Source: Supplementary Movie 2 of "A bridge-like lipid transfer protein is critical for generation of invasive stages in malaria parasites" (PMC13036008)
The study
The authors examine PfVPS13L1, a large VPS13-like protein, in Plasmodium falciparum blood stages growing inside human red blood cells. Its role is tested by knock-sideways: adding rapalog pulls the tagged protein to the parasite plasma membrane, away from its normal site.

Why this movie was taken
Live confocal timelapse of late-stage parasites (schizonts) carrying PfVPS13L1-GFP-SW, the Lyn-FRB-mCh mislocaliser and Halo-PhIL1, a marker of the inner membrane complex (IMC), a membrane organelle made during daughter-cell formation. Cells are controls (no rapalog) or had rapalog added at 34-38 h post-invasion; four cells per condition are included. Labelled rows: DIC (top), fluorescence projection of the Z-stack (middle), single slice (bottom). The grey fluorescence is presumably Halo-PhIL1, but no label in the two frames seen confirms this. Z-stacks every 20 min, starting at 36-40 h post-invasion. The printed clock reads 0 min first and 380 min last; it may restart between clips, and clip order is uncertain. Scale bar 2 µm.

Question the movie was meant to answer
How does the IMC marker signal change over time in late-stage parasites, and does it differ between control and rapalog-treated cells?

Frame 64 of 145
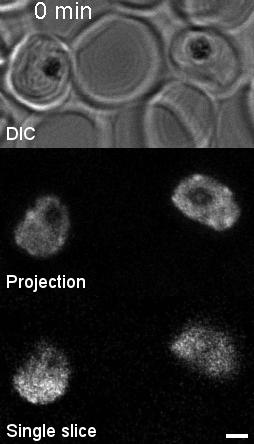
Two rapalog-treated parasites (the title card just before reads Rapalog, Example 1, Halo-PhIL1), each inside a human red blood cell, are at a stage before obvious daughter-cell formation. In each, haemoglobin digestion has packed haem into a compact haemozoin crystal mass, dark in DIC, and the matching gap in the fluorescence marks the food vacuole.

*P. falciparum* is known to multiply its nuclei in a shared cytoplasm, then divide it into merozoites, each shaped by an IMC that spreads beneath the plasma membrane. VPS13-family proteins are proposed to form hydrophobic bridges for bulk lipid flow that lets membranes expand (PMC8976877), so PfVPS13L1 might supply that growth. Rapalog pulls it to the plasma membrane. The four control parasites shown first set the standard: PhIL1 went from diffuse or peripheral foci to bright patches, then to radially arranged daughter outlines, and all four cells burst between about 160 and 360 min, scattering small labelled bodies.

Here most PhIL1 is not yet on resolvable IMC: it fills both parasite bodies diffusely, with no rings or cups around daughters. The right-hand parasite has a few brighter patches at its edge, possibly the first IMC sites or simply thicker cytoplasm in the projection; the single slice does not settle this. Two of the controls also began nearly diffuse, so this is a stage, not yet a defect.

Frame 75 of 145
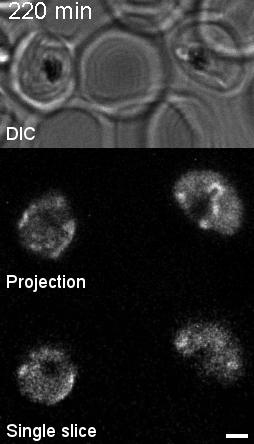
Both rapalog-treated parasites begin concentrating PhIL1 at discrete sites, as expected if it is being recruited from a cytoplasmic pool onto nascent IMC. The change is gradual. The left parasite starts nearly diffuse, shows small peripheral spots from about 20-80 min, and from about 160-180 min carries a patchy rim; by 220 min short bright arcs at its edge appear in both projection and slice, so overlapping cytoplasm alone is unlikely to explain them.

The right parasite's edge patches recur as foci, one also visible in the slice, which favours real marker accumulation over thicker cytoplasm, though several fade by 120-160 min and the signal becomes as even as at the start. A curved streak then appears beside its food vacuole and brightens by 220 min. It could be IMC on the parasite's upper or lower surface, or membrane deeper inside; the projection cannot separate these.

Much marker remains diffuse, with no regular set of daughter-sized rings. The nearly diffuse control parasites went from peripheral foci to daughter outlines in roughly 100-140 min, so assembly here looks slower and less even. That fits loss of PfVPS13L1 from its normal site, but two cells that may differ in age cannot prove it.

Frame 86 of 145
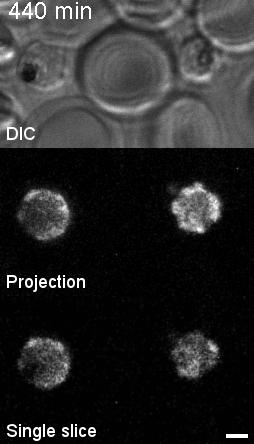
The two treated parasites build lobed, partly patterned IMC, then lose that pattern when their host cells break open. The left parasite gathers PhIL1 into thicker patches and small curved profiles by 260-280 min and stays lobed through 400. Between 400 and 420 min its host outline collapses to a faint ghost, and at 420 the parasite shows its clearest order: a ring of about eight merozoite-sized lobes in projection and slice, consistent with IMC over budding daughters. Within 20 min these lobes merge into a smooth, round body with a patchy rim.

The right parasite's beaded streak keeps brightening to 280 min. Between 280 and 300 its host outline disappears and the streak with it, as PhIL1 spreads into coarse granules, so it was not a stable IMC sheet. The granular body persists until 420, then contracts by 440 from about 5.2 to 4.5 µm, with a marker-rich, scalloped edge.

No merozoites scatter from either cell, whereas every control dispersed after its host opened. The lobes were therefore probably still joined through shared cytoplasm and fell back into one mass once unconfined, which favours failed division over late segmentation. Loss of PfVPS13L1 from its normal site could cause it; lysis before division was finished could look similar.

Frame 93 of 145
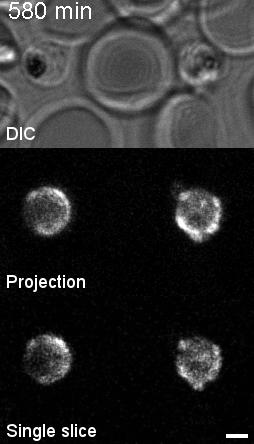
The treated parasites keep PhIL1 at a shared outer edge instead of dividing it among daughters. The left one stays round while its patchy rim becomes a smoother crescent, seen in projection and slice, around a dimmer but still labelled interior. The rim is weakest beside the haemozoin, where the food vacuole probably presses against the edge or the crystals block light.

The right parasite's lobes flatten by about 500-540 min, so they were probably not stably separated merozoites, which weakens the late-segmentation reading. A marker-rich bulge then appears on its edge at 560 min and persists as a blunt projection at 580, beside a thick peripheral band. It could be one budding daughter or a membrane bleb.

At roughly 46-50 h post-invasion, more than three hours after the last control burst on the same clock, each parasite remains one rounded body about 4.5 µm across, with no merozoite cluster or release. In the controls the haemozoin was left behind after the daughters dispersed. Stalled segmentation, possibly in dying cells, is now the likelier reading, and PfVPS13L1 mislocalisation could cause it. Imaging stress alone is less likely, because controls divided in the same kind of recording.

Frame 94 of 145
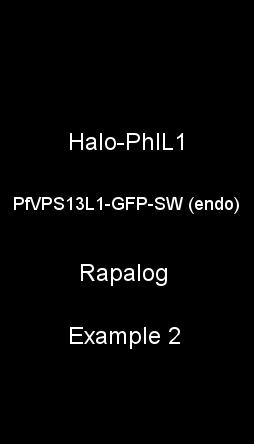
No parasites are visible here: a title card announces a second rapalog example, labelled Halo-PhIL1, and closes the first rapalog pair.

That pair, whose PfVPS13L1 had presumably been pulled to the plasma membrane, still moved PhIL1 from a diffuse pool to patches, arcs and a lobed rim, but never kept separate daughter outlines. In the controls the same marker went on to radially packed outlines and scattered daughters. PhIL1 recruitment may therefore continue while IMC expansion around each daughter falters, as expected if PfVPS13L1 helps supply lipid to the growing sacs. That remains a guess: the marker reports protein position, not lipid flow, and mislocalisation itself is not shown. Dying cells could look similar, so the test is whether further treated cells stop at the same step. "Endo" probably means PfVPS13L1 is tagged at its own gene.

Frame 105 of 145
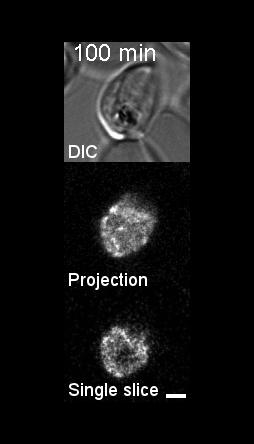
This second rapalog-treated parasite begins recruiting Halo-PhIL1 to discrete sites on much the same schedule as the first pair, so the early step of IMC assembly appears to start despite the treatment. At 20 and 60 min the marker is mostly diffuse in the cytoplasm. By 100 min it has gathered into small foci around the edge, with a short streak inside. The slice also shows a brighter, patchy, notched rim, so real accumulation is more likely than overlapping cytoplasm. These foci are probably nascent IMC, but no daughter-sized rings or cups are visible.

The haemozoin shifts toward the rounded end of the host cell between 60 and 100 min, and the dim centre in the slice shifts too, so the parasite or its food vacuole has moved and some new detail may reflect a different plane. The host cell outline remains intact. At roughly 38-42 h, lack of segmentation is not yet a defect; the informative step is whether these foci expand into separate daughters.

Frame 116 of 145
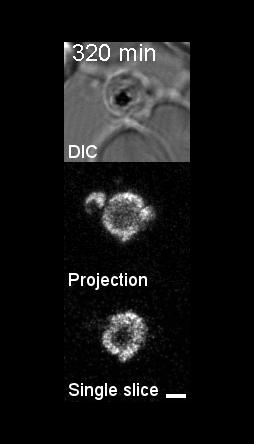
This rapalog-treated parasite starts to subdivide its surface, then loses that order, repeating the first pair's sequence. By 140 min the PhIL1 foci have grown into short arcs, and at 160-180 min they form a scalloped rim of small lobes, about eight around the slice, consistent with IMC over budding daughters. PhIL1 recruitment and some early expansion therefore occur, but no closed daughter outlines are resolved.

The host cell outline disappears between 140 and 160 min, probably through membrane rupture or haemoglobin leakage. This is only slightly before the earliest control burst (160-180 min), but the pattern is less mature: controls already had radial daughter outlines across the whole cell. By 200 min the lobes have merged into a few coarse patches, while the body looks granular in DIC until 280. By 300 min the main body is suddenly round, with a thick rim and a dim centre.

Small labelled material appears beside it at 260 min and is cup-shaped by 320, while a bulge remains attached. It could be a shed fragment or a malformed daughter. No cluster of merozoites scatters. Failed segmentation fits PfVPS13L1 loss, although lysis before the IMC was complete could itself cause the collapse.

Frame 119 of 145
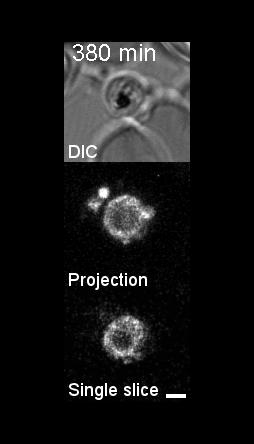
The main parasite body has stopped remodelling and stays one undivided compartment, about 4.5 µm across, far larger than a merozoite. Its PhIL1 rim persists around a dim centre containing the haemozoin and, probably, the food vacuole, and its brightness stays nearly constant from 320 to 380 min, so the marker is held stably at the edge and neither leaks away nor bleaches much. The attached bulge changes shape slightly without separating, so it is not completing a bud.

The only clear change is in the neighbouring cup, which resolves into two pieces by 340 min: a compact, bright body about 1 µm wide and a fainter, irregular patch. Both then stay beside the parasite. They could be two small daughters that pinched off, or a membrane fragment that broke and condensed; with no haemozoin-bearing cell there in DIC, a drifting neighbour seems unlikely.

At roughly 42-46 h, this rapalog-treated parasite has therefore recruited PhIL1 but partitioned little, if any, of itself into daughters. Controls at the same clock times had scattered as small bodies, leaving their haemozoin behind, which favours a treatment effect; host lysis before segmentation finished still competes as the immediate cause.

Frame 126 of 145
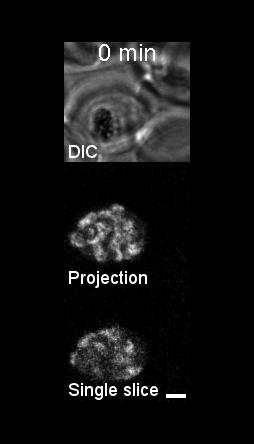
This third rapalog-treated parasite is further along in building its IMC than the earlier treated cells were at their start. PhIL1 already lies in many short arcs and curved bands across the parasite, with little diffuse signal, and one ring near its haemozoin-bearing end is roughly merozoite-sized. The slice shows matching patches at the edge and inside, though not complete rings, so overlap in the projection could create some outlines.

The host cell is still intact, so this much IMC patterning precedes any lysis. Loss of PfVPS13L1 from its normal site therefore probably does not block early IMC expansion, and any defect would lie in extending or closing it. However, this schizont may simply be older, with IMC begun before rapalog acted.

The most advanced control also began with separate bright patches; it arranged them into a radial set of outlines around a central haemozoin mass within about 80-100 min, and burst 80-100 min after that. The key question is whether these profiles follow that course or collapse while the host stays whole.

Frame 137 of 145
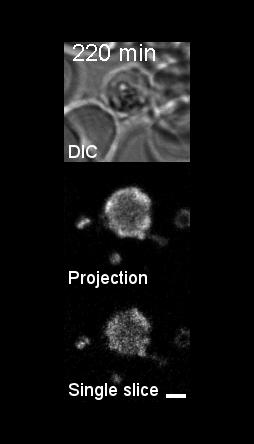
This rapalog-treated parasite breaks out of its host cell but releases only a few daughter-sized bodies, leaving most of itself undivided. While the host is intact, the PhIL1 arcs become rounded, roughly daughter-sized patches by 40-100 min, with a cleft opening near the haemozoin, but not the radial outlines of the controls. Between 120 and 140 min the host outline is lost and several labelled bodies, about 1-1.5 µm wide, lie around a scalloped central mass. The mass is still scalloped but smaller at 160 min; by 180 it has rounded into a haemozoin-containing sphere about 4.5 µm across, its lobes merged into a thick rim, and it stays so at 220 min.

Probably many budding daughters were still joined by shared cytoplasm and plasma membrane, so they relaxed into one body once released. A similar residual mass of partly divided cells, with a few free merozoites and normal rupture timing, follows knockdown of PfMOP, a protein needed for IMC formation (PMC4853479). This makes egress with failed cytokinesis likelier than collapse while confined, and the small pieces in example 2 may also be daughters. Controls at rupture fell apart completely and left the haemozoin behind. Rupture before division finished remains possible here, at a nominal 38-42 h, slightly earlier than any control burst.

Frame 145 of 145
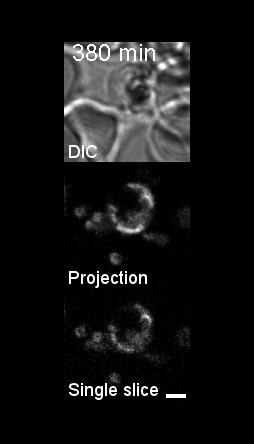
The undivided mass probably loses its cytoplasm while part of its IMC stays behind, so it ends as a dying remnant rather than a late-dividing schizont. It is still round and filled through 260 min; by 280 min the diffuse PhIL1 at its centre has fallen by about two-thirds, while the brightest parts of the rim lose only about a third and a released body beside it keeps its brightness. Bleaching or a display change should not spare these, so soluble marker probably leaked through a ruptured plasma membrane within 20 min, leaving the IMC-bound fraction. Meanwhile the DIC texture contracts into a compact haemozoin mass beside a pale area, and by 340-380 min the rim is an open crescent.

The small bodies, about 1 µm wide, persist nearby, some ring-like, as expected for IMC around merozoites or their ghosts; none visibly enters a neighbour.

All four rapalog-treated parasites recruited PhIL1 yet left most of the parasite undivided, whereas all four controls scattered as small bodies. That fits PfVPS13L1 supporting IMC extension or completion; whether host rupture before division finished contributes is not settled by this marker.

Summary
*P. falciparum* schizonts multiply nuclei in shared cytoplasm, then form an IMC around each daughter before egress. PfVPS13L1 may supply lipid for that membrane growth. Title cards identify two control clips (four cells) and three rapalog clips (four cells), all showing Halo-PhIL1.

In the controls, diffuse marker and peripheral foci became bright patches, then radially packed daughter outlines, and every parasite burst, between about 160 and 360 min, scattering small labelled bodies and leaving its haemozoin behind. In rapalog-treated cells PhIL1 reached the forming IMC, but most of each parasite stayed undivided. In the first pair, diffuse marker became patches and arcs by about 220 min; the left cell showed a ring of about eight lobes at 420, just as its host opened, and smoothed by 440. The right cell lost its host outline by 300 and contracted at 420-440. Both ended as rounded bodies at 580. The second example formed foci by 100 min and a scalloped rim by 160, when its host outline had gone, and was round by 300. The third began with many arcs and one daughter-sized ring. Its host broke between 120 and 140 min, a few small bodies separated, and the remainder became a sphere by 180. That sphere lost its diffuse signal between 260 and 280, leaving an open rim at 380.

PhIL1 recruitment and early IMC patterning were therefore separable from completed division. Lipid flow and PfVPS13L1 mislocalisation were not shown.

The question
Yes, the IMC marker changes over time, and its course differs between conditions. In controls it went from foci (frames 7 and 33-38) to patches (frames 9 and 39-42) to daughter outlines filling the cell (frames 12-16 and 42-50), and then to dispersed bodies (frames 17-26 and 47-57). In treated cells it went from diffuse (frames 64 and 100-103) to foci, arcs and lobes (frames 75-85, 105-109 and 126-132), then to a coarse rim around an undivided body (frames 86-93, 115-119 and 135-145). Four of four controls dispersed; none of the four treated cells did so fully, and one released a few bodies. This suggests that IMC assembly starts without PfVPS13L1 at its normal site, but its extension, closure or coupling to cytokinesis fails.

The limits are four selected cells per condition, different starting stages (the third treated example was already patterned at 0 min), and a marker that cannot show membrane continuity. Imaging stress alone is unlikely, since controls divided in matching recordings.

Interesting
First, the third parasite separated a few daughter-sized bodies from a large remnant (frames 133-145). Egress may proceed without complete cytokinesis, as after PfMOP knockdown, where rupture timing was normal but a mass of partly divided cells remained (PMC4853479). I am confident of the partial separation, less of its cause. Plasma membrane, DNA and basal complex markers, plus invasion assays, would show whether these bodies are nucleated, viable merozoites.

Second, that remnant lost about two-thirds of its central PhIL1 between 260 and 280 min while much of its rim and a neighbouring body kept theirs. PhIL1 may exist as a soluble pool and a stable IMC-bound pool. I am confident of the selective loss, moderately of leakage. FRAP and a membrane-impermeant dye could test both.

Third, treated hosts opened over roughly the same clock range as controls (120-420 against 160-360 min), yet before daughter outlines were complete. The egress programme may therefore run on its own timer while segmentation lags; alternatively, treatment or light weakens the vacuole or host membrane. Confidence is low with so few cells. Vacuole and host membrane markers, and an egress inhibitor that gives treated cells more time, would show whether they can still finish dividing.

